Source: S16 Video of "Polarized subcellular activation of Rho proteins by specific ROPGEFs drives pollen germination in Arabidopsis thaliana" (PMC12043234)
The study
The authors film Arabidopsis thaliana pollen germinating in vitro and ask how ROP GTPases, and the ROPGEF proteins that activate them, take part in starting pollen tube growth. They use fluorescent fusion proteins, mutants and reporters.

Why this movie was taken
Earlier work showed that pollen-expressed ROPs are needed for germination, but where they are in the grain at this stage had not been reported in detail. This is one of three matching movies (ROP1, ROP3, ROP5). Yellow is mCitrine fused to ROP3, expressed from the ROP3 promoter, so it reports where the ROP3 protein is, not whether it is active. Single panel, confocal, one colour; pollen on solid germination medium at 22 °C. The plant background of this line is not stated in the text. The printed clock runs from -15.0 to 5.0 min, about 30 s per frame; 0 is defined as the first frame with a visibly emerged tube. Scale bar 10 µm.

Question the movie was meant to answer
How is ROP3 distributed in the pollen grain before and during germination, and does this distribution change over time?

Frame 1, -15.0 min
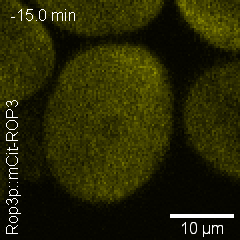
An Arabidopsis pollen grain is a large vegetative cell that carries the sperm cells inside a patterned wall, and to germinate it must choose one site on its surface and push out a tube there. ROP GTPases are molecular switches: ROPGEFs load them with GTP at the plasma membrane, GAPs switch them off, and GDI can hold the lipid-modified, inactive form in the cytosol. In growing pollen tubes, active ROP at the tip directs actin, calcium and exocytosis so that new wall and membrane are added there. This movie asks whether ROP3 gathers at the future exit site before the tube appears; mCitrine-ROP3 shows where the protein is, not whether it is GTP-bound.

Fifteen minutes before emergence, the grain is an intact oval with no bulge, and ROP3 is spread through most of its cytoplasm, with no sharp line at the cell edge, so a large pool is probably cytosolic or on internal membranes. One shoulder of the grain is already richer in ROP3, by roughly a third over the grain's average, as a broad, diffuse zone rather than a membrane patch. It could be early polarity, or simply cytoplasm that is denser or contains fewer organelles there; a single frame cannot separate these. A faintly dimmer spot near the grain's centre may be a nucleus or other organelle that excludes ROP3.

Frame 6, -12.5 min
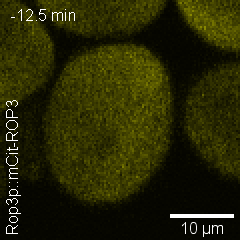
The grain is still in its pre-emergence phase, and ROP3 has not visibly been recruited to the plasma membrane: it stays spread through the cytoplasm, with no sharp edge line and no bulge. The ROP3-rich shoulder persists throughout these 2.5 minutes as a broad zone reaching several micrometres inward, neither clearly strengthening nor tightening into a patch. That makes it a lasting asymmetry rather than a chance fluctuation, but with no marker for cytoplasmic volume it could still be organelle-poor cytoplasm rather than selective ROP3 accumulation.

The interior is less static. The ROP3-poor spot becomes more distinct and shifts step by step from near the grain's centre by about 1.5 µm, directly away from that shoulder. Probably a nucleus, vacuole or organelle cluster is being moved as the cytoplasm reorganises before germination, although a small change in focal plane could look similar. Whether the shoulder marks the future exit site remains open.

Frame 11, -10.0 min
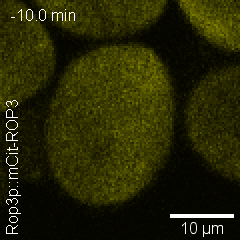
The grain is moving an internal compartment away from its ROP3-rich shoulder while its own outline starts to change very slightly. The ROP3-poor spot continues in the same direction as before, from about 3 to about 5 µm from the grain's centre, so an organelle that excludes ROP3, perhaps a nucleus or vacuole, is probably being transported toward the far end. A gradual tilt of the grain is less likely to carry one spot so steadily, but it is not excluded.

ROP3 remains a mostly internal pool, with no sharp line at the plasma membrane and no bulge. The ROP3-rich shoulder is now about five minutes old and has neither brightened steadily nor narrowed to a patch, and it grades into a modestly richer zone along the same flank. A broad gradient that reaches deep into the cell fits uneven cytoplasm, or organelles displaced to the other side, at least as well as local ROP3 recruitment. If ROPGEFs are already marking an exit site, that has not produced a ROP3 patch detectable here, though a small membrane-bound fraction could be hidden by the cytoplasmic pool.

The oval lengthens by about 0.4 µm along the axis through the shoulder, with no change in width. This is near the limit of what these images resolve, but it is the direction expected if the grain is beginning to yield along that axis.

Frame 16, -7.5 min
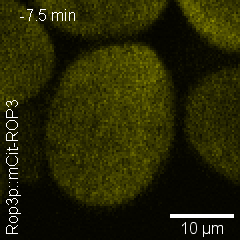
The grain remains in its pre-emergence phase. ROP3 is still mainly an internal pool, with no sharp line at the plasma membrane and no tube or distinct bulge. The ROP3-rich shoulder stays in the same place, now for 7.5 minutes, so the asymmetry is stable. Its enrichment still reaches deep into the cytoplasm, and it does not clearly brighten beyond frame-to-frame noise. Any extra ROP3 recruited to a membrane domain here is therefore too little to stand out from the cytoplasmic pool.

The ROP3-poor spot, which had moved toward the far end of the grain, loses definition by about -9 min, leaving a vague dim area toward the flank opposite the shoulder. The organelle probably left the optical section, so its movement cannot be followed through this interval.

The shoulder narrows: 2 µm behind its edge the grain is now nearly 1 µm less wide than at -10 min, while the opposite end keeps its shape, and the neighbouring flank looks flatter. That might be the first yielding of the wall under turgor, but a small tilt or focus change could look the same.

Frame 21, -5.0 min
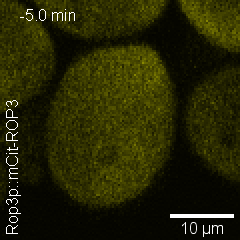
The grain is still reorganising internally without detectably recruiting ROP3 to its plasma membrane. ROP3 stays mostly in the internal pool, and the enriched shoulder keeps its place and its modest, diffuse strength, with no thin line at the edge. Five minutes before emergence, any polarity cue here has therefore not produced a visible ROP3 patch.

The grain's shape gives a slightly stronger hint. The shoulder stays squared-off through the interval, and by -5 min the flank on its far side has drawn in slightly, so the grain tapers a little more toward the shoulder. Local wall yielding under turgor could do this, but so could a small rotation of the grain, and there is still no distinct bulge.

A ROP3-poor spot about 3 µm across becomes clear again from about -5.5 min, in the half of the grain away from the shoulder. An organelle that excludes ROP3, perhaps a vacuole or nucleus, has probably moved back into the optical section, which supports internal motion rather than permanent loss of the earlier spot.

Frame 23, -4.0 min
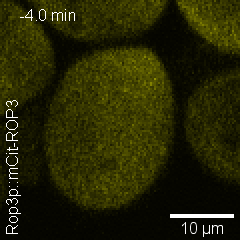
The grain still shows no detectable recruitment of ROP3 to its plasma membrane four minutes before emergence. ROP3 remains a mainly internal pool, and the enriched shoulder keeps its position and its broad, grainy gradient without a thin edge line. The -4.5 min image appears to repeat the -5.0 min one, so this interval gives only one new look at the cell.

The tapered, squared-off shoulder persists but does not protrude further. The whole grain shifts by about half a micrometre, but its neighbours shift similarly, so this is drift rather than growth. The lasting taper still allows slow wall yielding, but does not show it.

The ROP3-poor spot becomes fainter and flatter and lies about 1 µm farther from the shoulder, after allowing for drift. The organelle that probably excludes ROP3 may be moving or leaving the optical section; one step cannot establish directed transport.

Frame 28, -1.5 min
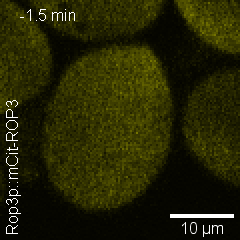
The grain is probably starting to yield at its ROP3-rich shoulder, and still no ROP3 has visibly gathered at the plasma membrane there. From about -3.5 min the shoulder goes on sharpening, from a squared corner into a blunt point, and its outer flank straightens. By -1.5 min the grain is about 0.5 µm longer along the axis through the shoulder than at -4 min, with no change in width. Turgor pushing on a locally softened wall would do this. A slight rotation or focus change is less likely now that the change persists and builds, but it is not excluded, and no tube protrudes yet.

ROP3 fills the shoulder as the same broad, diffuse gradient, neither clearly brighter nor drawn into a cap. If ROP activity is directing this site, it has not needed a large, visible redistribution of ROP3; local activation by ROPGEFs could suffice, but this reporter cannot show it.

The ROP3-poor spot stays in one place, about 5 µm from the grain's centre on the side away from the shoulder. It is clearest at -2.5 and -2.0 min and lost at -1.5 min, which fits an organelle now parked in the far half and slipping in and out of the optical section.

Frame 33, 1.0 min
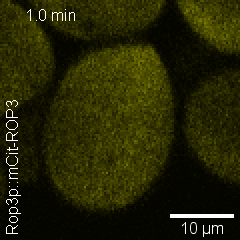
The grain crosses into germination at its ROP3-rich shoulder, the site that was already richer in ROP3 15 minutes earlier. The clock puts emergence at 0 min, but what this section shows so far is only a blunt corner: from -1.5 to 1.0 min the grain lengthens by only about 0.3–0.4 µm along that axis, and the corner is slightly narrower. This supports local wall yielding over rotation, though only weakly at this size. Turgor probably pushes out the softened wall, while secretion may begin to supply new material.

ROP3 fills the emerging corner and continues several micrometres back into the grain as a broad gradient. Its contrast with the adjoining long flank rises, from about 1.6-fold before -1 min to about 1.8-fold at 0 and 1.0 min, mostly because that flank becomes poorer in ROP3, while the corner itself gains only a few per cent. Cytoplasm may be shifting toward the exit side. No thin membrane line or cap appears, so the start of outgrowth does not coincide with a detectable sharp recruitment of ROP3. The lasting shoulder did predict the exit site, although denser cytoplasm there could still explain its signal.

The ROP3-poor spot is visible again from -1.0 min in the far half of the grain, close to where it was before.

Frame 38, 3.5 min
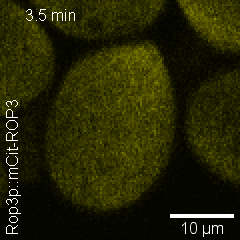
The grain is extending its new outgrowth very slowly, and ROP3 enters it as part of the internal pool rather than as a membrane cap. Between 1.0 and 3.5 min the grain lengthens by only about 0.2–0.3 µm through the blunt corner, which also narrows further, while its width and its opposite end stay almost the same. That change of shape favours local wall expansion over rotation. At roughly 0.1 µm/min this is far slower than established Arabidopsis tubes, which can grow at about 5 µm/min (PMC4809301). Germinating Arabidopsis pollen is known to spend a first lag phase of about 12 minutes with little growth, thought to be mainly turgor-driven bulging (PMC4404733), so the grain is probably still stretching and remodelling its wall at the exit site.

ROP3 is a few per cent richer in the corner than just before emergence when the images of this interval are taken together, and the stronger contrast with the adjoining long flank is kept. The rise is small and reaches deep into the grain, so cytoplasm moving into the outgrowth could explain it as well as selective recruitment. The ROP3-poor spot is distinct only around 2.5 min, again fitting an organelle crossing the optical section.

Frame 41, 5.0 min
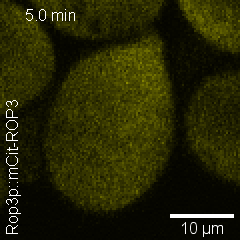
The grain now pushes a short, blunt outgrowth from the exit site. Its tip barely advances until 4.5 min, then moves out by roughly 1 µm by 5.0 min, while the opposite end and the neighbours shift much less. Both flanks now look straight to slightly hollow, so local wall expansion explains the shape far better than rotation. This fits turgor overcoming the softened wall after slow yielding, perhaps with secretion adding material, but one step cannot show that sustained fast tip growth has begun.

ROP3 fills the outgrowth without forming a cap or sharp membrane line. The extreme tip is no brighter than the cytoplasm just behind it, and perhaps dimmer, although a thin tip partly outside the optical section would also look dim. The broad enrichment still reaches deep into the grain. Across this germination, ROP3 therefore shows a lasting diffuse bias toward the exit site, but no detectable recruitment to its membrane. ROP3 activity there, or a small membrane-bound pool, remains possible.

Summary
A pollen grain germinates by selecting one site, locally softening its wall there and letting turgor push out a tube. Work on growing pollen tubes shows that ROPGEF-activated ROPs at the plasma membrane direct actin and secretion. Here the grain keeps ROP3 mainly as a diffuse internal pool throughout. At -15 min it is a smooth oval, and one shoulder is already about a third richer in ROP3 than the grain's average, over a zone several micrometres deep. That bias keeps its place. From -15 to -10 min a ROP3-poor spot, probably an organelle, moves about 3.5 µm away from the shoulder, then stays in the far half of the grain and slips in and out of the optical section. The shoulder narrows gradually, visibly squarer from about -7.5 min and a blunt point by -1.5 min, while the grain lengthens along that axis by almost 2 µm between -15 and 0 min without widening, probably as the wall yields. Outgrowth is very slow around the clock's 0 min, about 0.1 µm/min, then the tip steps out by about 1 µm between 4.5 and 5.0 min. By then the grain carries a short, blunt outgrowth filled with ROP3 but without a membrane cap.

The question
The movie answers partly. ROP3 is distributed through the cytoplasm before and during germination, with a broad bias toward the future exit site. The bias is present at -15, -10 and -4 min, persists at 1 min, and extends into the outgrowth at 5 min. It changes little: the exit side gains only a few per cent, while its contrast with the adjoining long flank rises from about 1.6- to 1.8-fold around 0 min, mainly because that flank dims. No frame shows sharp recruitment to the plasma membrane. Such a line can be seen in this kind of imaging: a companion movie of the CRIB4 reporter, which is expected to bind active ROP, shows one at the exit side from about -8.5 min. So local activation without much ROP3 relocation is plausible, but it was seen in another grain. In the companion ROP1 grain the exit side rises from about 1.4 to 1.8 times the average before emergence; in the ROP3 grain it does not. One grain, one optical section and no cytoplasmic reference cannot separate selective ROP3 enrichment from denser cytoplasm, exclude a small membrane pool, or report ROP3 activity. Four of the 41 images repeat the one before, so times are good to about half a minute.

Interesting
1. The ROP3-rich shoulder predicts the exit site at least 15 minutes ahead. The grain may polarise its cytoplasm early, or ROP3 may be selectively retained there. In the companion GEF12 grain the richest side at -15 min was not the exit side, so uneven cytoplasm alone need not mark the exit. I am confident of the coincidence in this grain, but not of its cause. Co-expressing a free fluorescent protein and measuring the ROP3 ratio in many grains would test this.

2. An internal compartment moves away from the future exit site before any outgrowth. A dark compartment in the companion CRIB4 grain does the same between about -10 and -6 min, so this may be a regular part of polarisation. Vacuoles opposite the exit site are known from later, rapid tube growth (PMC4404733). Confidence is moderate for the movement and low for the identity; nuclear and vacuole markers would settle it.

3. A partly visible neighbour, the brightest grain, keeps a ROP3-rich flank from -15 to 5 min without an outgrowth in focus. Such enrichment may not be sufficient for germination, or may reflect cytoplasmic layout. Confidence is low: the grain is cropped, and a faint haze that builds beside it from about -11 min could be an out-of-focus tube from it or from another grain. Three-dimensional imaging of whole grains would help.

4. The exit site yields slowly, then steps outward late. This could reflect gradual wall softening followed by a mechanical release. Confidence is moderate for the slow yielding and low for the step, which rests on one interval. Faster three-dimensional imaging with a wall stain, plus small osmotic shifts, would test it.

